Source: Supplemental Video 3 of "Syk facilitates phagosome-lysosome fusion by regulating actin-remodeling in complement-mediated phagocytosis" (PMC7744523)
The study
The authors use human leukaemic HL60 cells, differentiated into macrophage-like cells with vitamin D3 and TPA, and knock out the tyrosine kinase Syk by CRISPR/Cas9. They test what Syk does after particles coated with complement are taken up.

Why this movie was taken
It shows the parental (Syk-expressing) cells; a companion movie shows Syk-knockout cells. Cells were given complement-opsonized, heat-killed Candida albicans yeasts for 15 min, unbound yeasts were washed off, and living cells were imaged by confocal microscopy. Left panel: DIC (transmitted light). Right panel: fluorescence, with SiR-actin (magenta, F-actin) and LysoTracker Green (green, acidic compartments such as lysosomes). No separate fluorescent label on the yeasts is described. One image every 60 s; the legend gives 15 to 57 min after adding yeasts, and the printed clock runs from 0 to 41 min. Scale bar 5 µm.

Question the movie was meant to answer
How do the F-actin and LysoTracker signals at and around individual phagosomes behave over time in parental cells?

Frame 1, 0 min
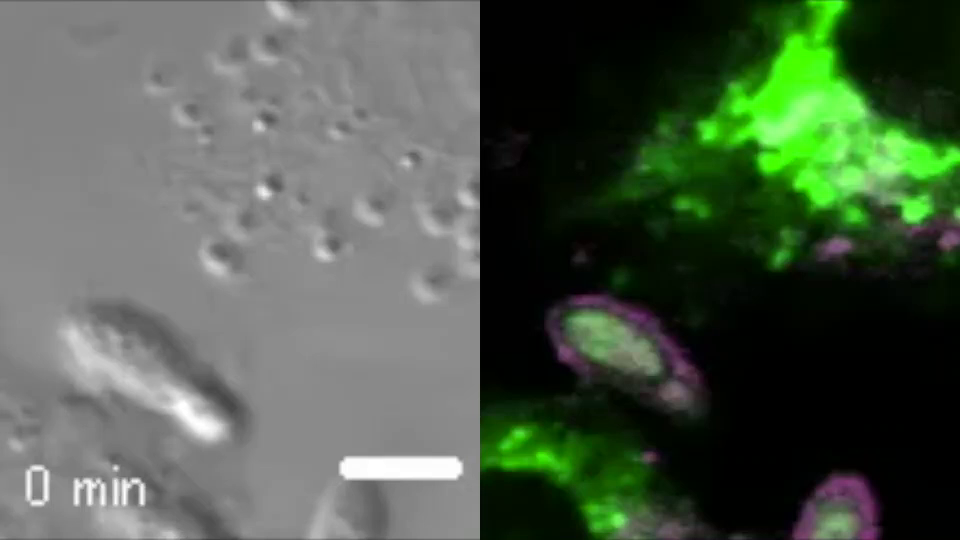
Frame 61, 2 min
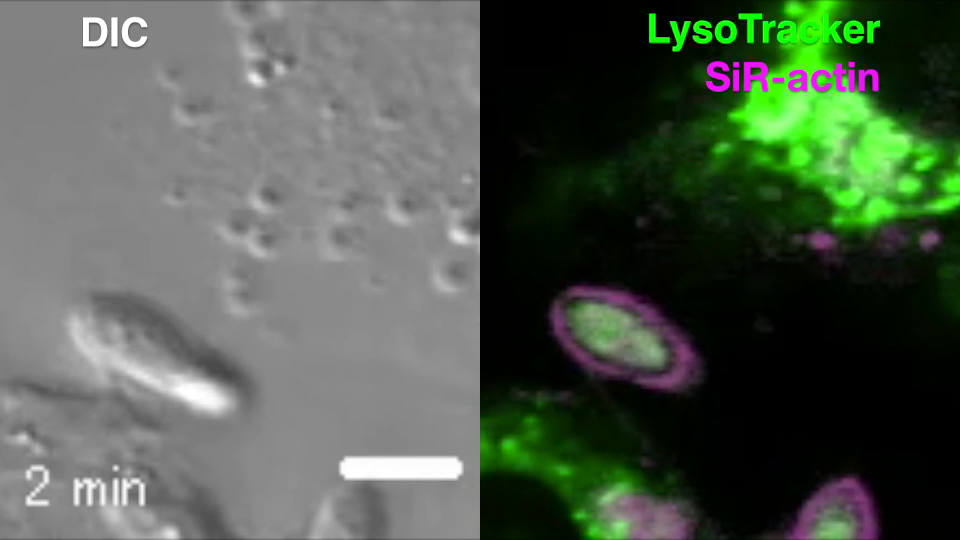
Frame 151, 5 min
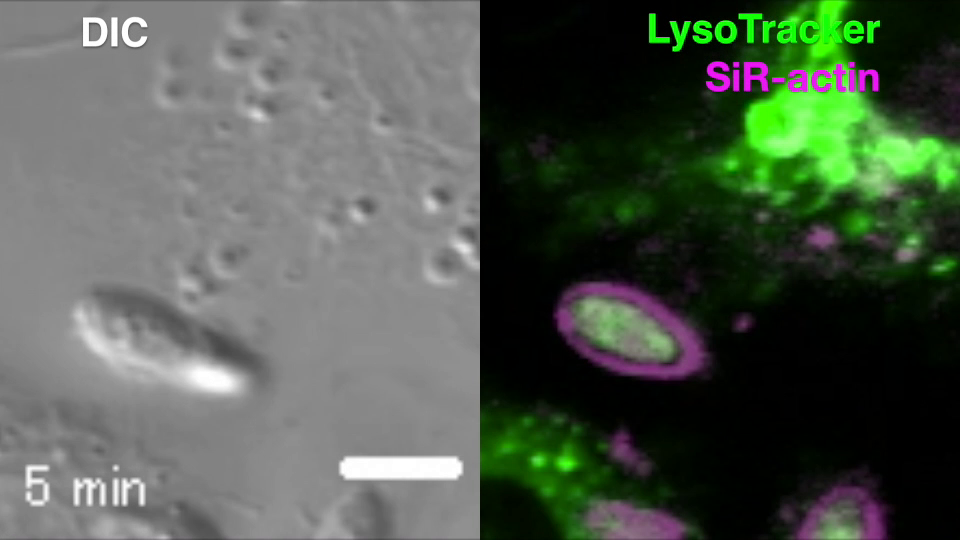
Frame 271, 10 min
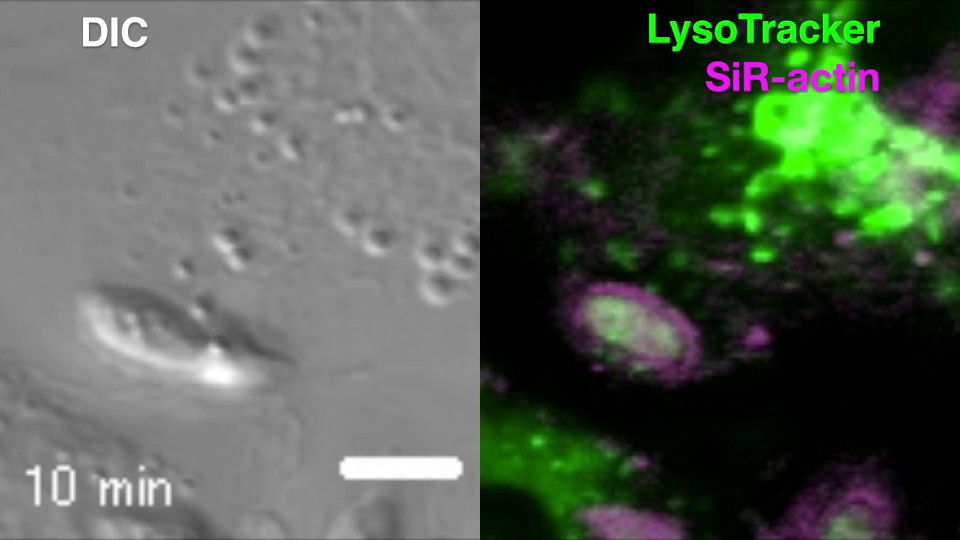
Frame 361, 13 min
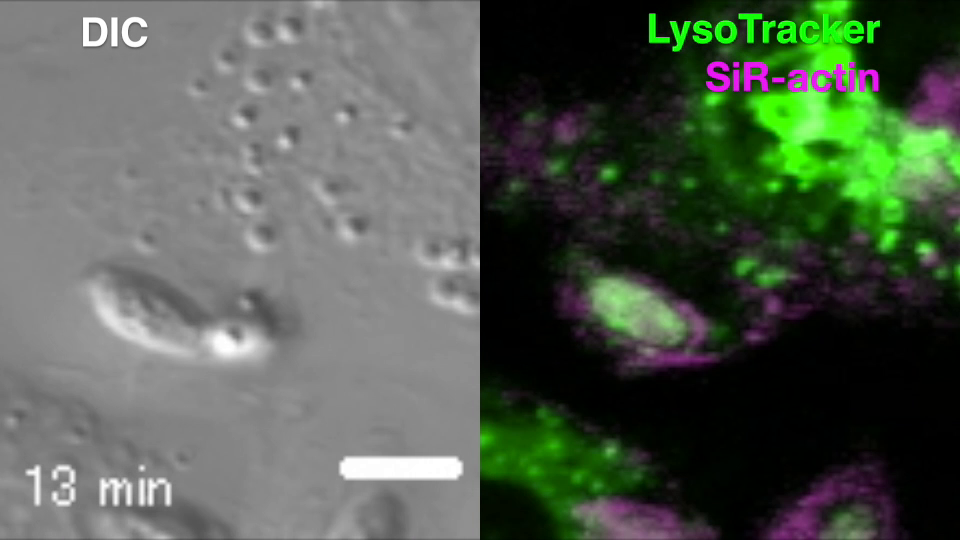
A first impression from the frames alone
The macrophage appears to fold the yeast pair at the neck. Seen: in DIC the refractile second body is almost in line with the first yeast at 0-6 min. It lies roughly horizontal by 12-20 min and points back toward the cell body by 33-41 min, while the first yeast keeps nearly the same tilt. The pair therefore goes from nearly straight to a clear V that opens toward the cell. Most of the bend develops while the SiR-actin arc lines the outer, convex side, and the last tilt follows the loss of that arc. Established knowledge: macrophages can fold long Candida hyphae using actomyosin. Inference: a pulling or wrapping sheet could bend a short yeast pair at its weak neck, which would help package it. The earlier notes described only the late tilt, not a progressive fold. Rotation of the second body into the imaging plane could produce part of the apparent angle.

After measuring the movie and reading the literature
Yeast pair swings into focus, probably not folded
A pair of joined yeasts at the edge of one macrophage seems to bend from nearly straight into a V, but its second yeast starts outside the focal plane and swings into it, and once both yeasts can be measured the angle hardly changes, so most of the apparent folding is probably a bent pair turning.

The decisive test, the angle in three dimensions, cannot be run: there is no z-stack and only one pair (n = 1; 0 of 3 other movies has one). What follows concerns that pair alone.

Macrophages are known to fold long Candida filaments. Folding a two-cell yeast pair at its neck would extend this. The outline here does change from nearly in line to a V: in coordinates fixed to the first yeast, the second swings sideways by about 75 px (3.2 µm), mostly between clock 11 and 19 min, while an actin arc lines the outer side. It starts on the opposite side of the axis and passes through 'straight'.

For the first half of the movie, however, the angle on the screen is not the angle at the neck. The second body is brilliant in DIC yet almost missing from the confocal section (green 15-33 at images 1-11, against about 150-165 in the first yeast). It fills in at images 19-24, as its DIC glare fades. It therefore probably lies out of the plane and comes into it. A bent pair turning would look like this: straight and out of focus, then bent and sharp.

Once both bodies are in section, the angle goes from about 41° to 44° in 17 minutes, with scatter from 37.5 to 46°. Both bodies turn the same way, by about 9° and 6-7°, so the late tilt is mainly rotation of the pair.

Could the early pair have been straight? I straightened the late pair digitally, matched its contrast to the early glare and blurred it. Straightened, its tip reaches 143-150 px; left bent, 126-132. The early tip is at 137.5, 134.5 and 126.0 at three thresholds. A straight start fits none of them. But the two looser thresholds exceed the unchanged-bend prediction by 4-10 px, which goes against pure turning and leaves room for a true bend of up to about 20°. Blur is a crude model of defocus. Roll of the first yeast was looked for in its texture and not shown.

A still in Fig 5a shows a parental-cell pair almost straight after the 2 h chase, so folding is not obligatory.

The paper does not discuss particle shape or orientation in the passages and figures examined. The nearest published match is tilting of rigid dumbbells during wrapping (PMC10214445); filament folding (PMC8053999) and force at budded-yeast necks (PMC3022777) are also known.

Verdict: outline change seen; cell-driven folding unsupported; mainly a projection effect. Cause untested.

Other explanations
1. Turning plus a true bend of up to about 20° at the neck (about 19%). FOR: low-threshold tip reach exceeds the unchanged-bend control even after contrast and blur matching. AGAINST: threshold 30 agrees with no change; imperfectly modelled glare has the same sign. Not excluded.

2. Cell-driven fold from a straight pair, as first read (about 4%). FOR: timing with the actin arc on the convex side; macrophages fold Candida filaments (PMC8053999). AGAINST: second body out of section early; late angle rises only about 3°; straightened controls overshoot the early tip at every threshold.

3. Stage or focus drift alone (about 1%). AGAINST: the first yeast keeps its sectioned outline and, in images 2-8, its actin ring while the second moves relative to it.

4. Yeast growth. AGAINST: yeasts are heat-killed.

5. Segmentation or saturation artefact in the late angle: three thresholds agree within about 2°, 2.7° at worst (image 35), but saturation limits finer claims.

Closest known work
Nearest to what the pixels support: PMC10214445 (opened), dumbbell particles wrapped by lipid vesicles: rigid two-lobed particles tilt during wrapping without bending. Differs: passive vesicles, no actin.

Nearest to the first reader's idea: PMC8053999 (opened), Immune cells fold and damage fungal hyphae: macrophages fold Candida hyphae and tup1 pseudohyphae, often at septal junctions, with actin at some folds. Differs: long filaments; here a two-cell pair whose fold is not shown.

PMC3022777 (opened): Dictyostelium concentrates actin at budded-yeast necks and can sever them. Differs: amoeba; stalling or severing, not bending.

PMC7948798 (opened): CR3 slow sinking uptake over 10-25 min. Differs: red cells; passages read do not treat orientation.

PMC10581180 (abstract only): Cx43-mediated hyphal folding.

Left as new: at most one example of a killed yeast pair turning during complement uptake; no new mechanism.

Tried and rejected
Bright-lobe tip position (112±3.5 early, 111.5±3.8 late) looked constant, but the straightening control moved it only a few pixels, so it was dropped as uninformative. It was replaced by the outer DIC envelope, which moves about 13-20 px in the control. Whole-pair connected DIC extent failed after image 13 when the component broke at the neck. Texture correlation for roll was inconclusive. Neighbouring phagosomes at the bottom edge were not analysed.

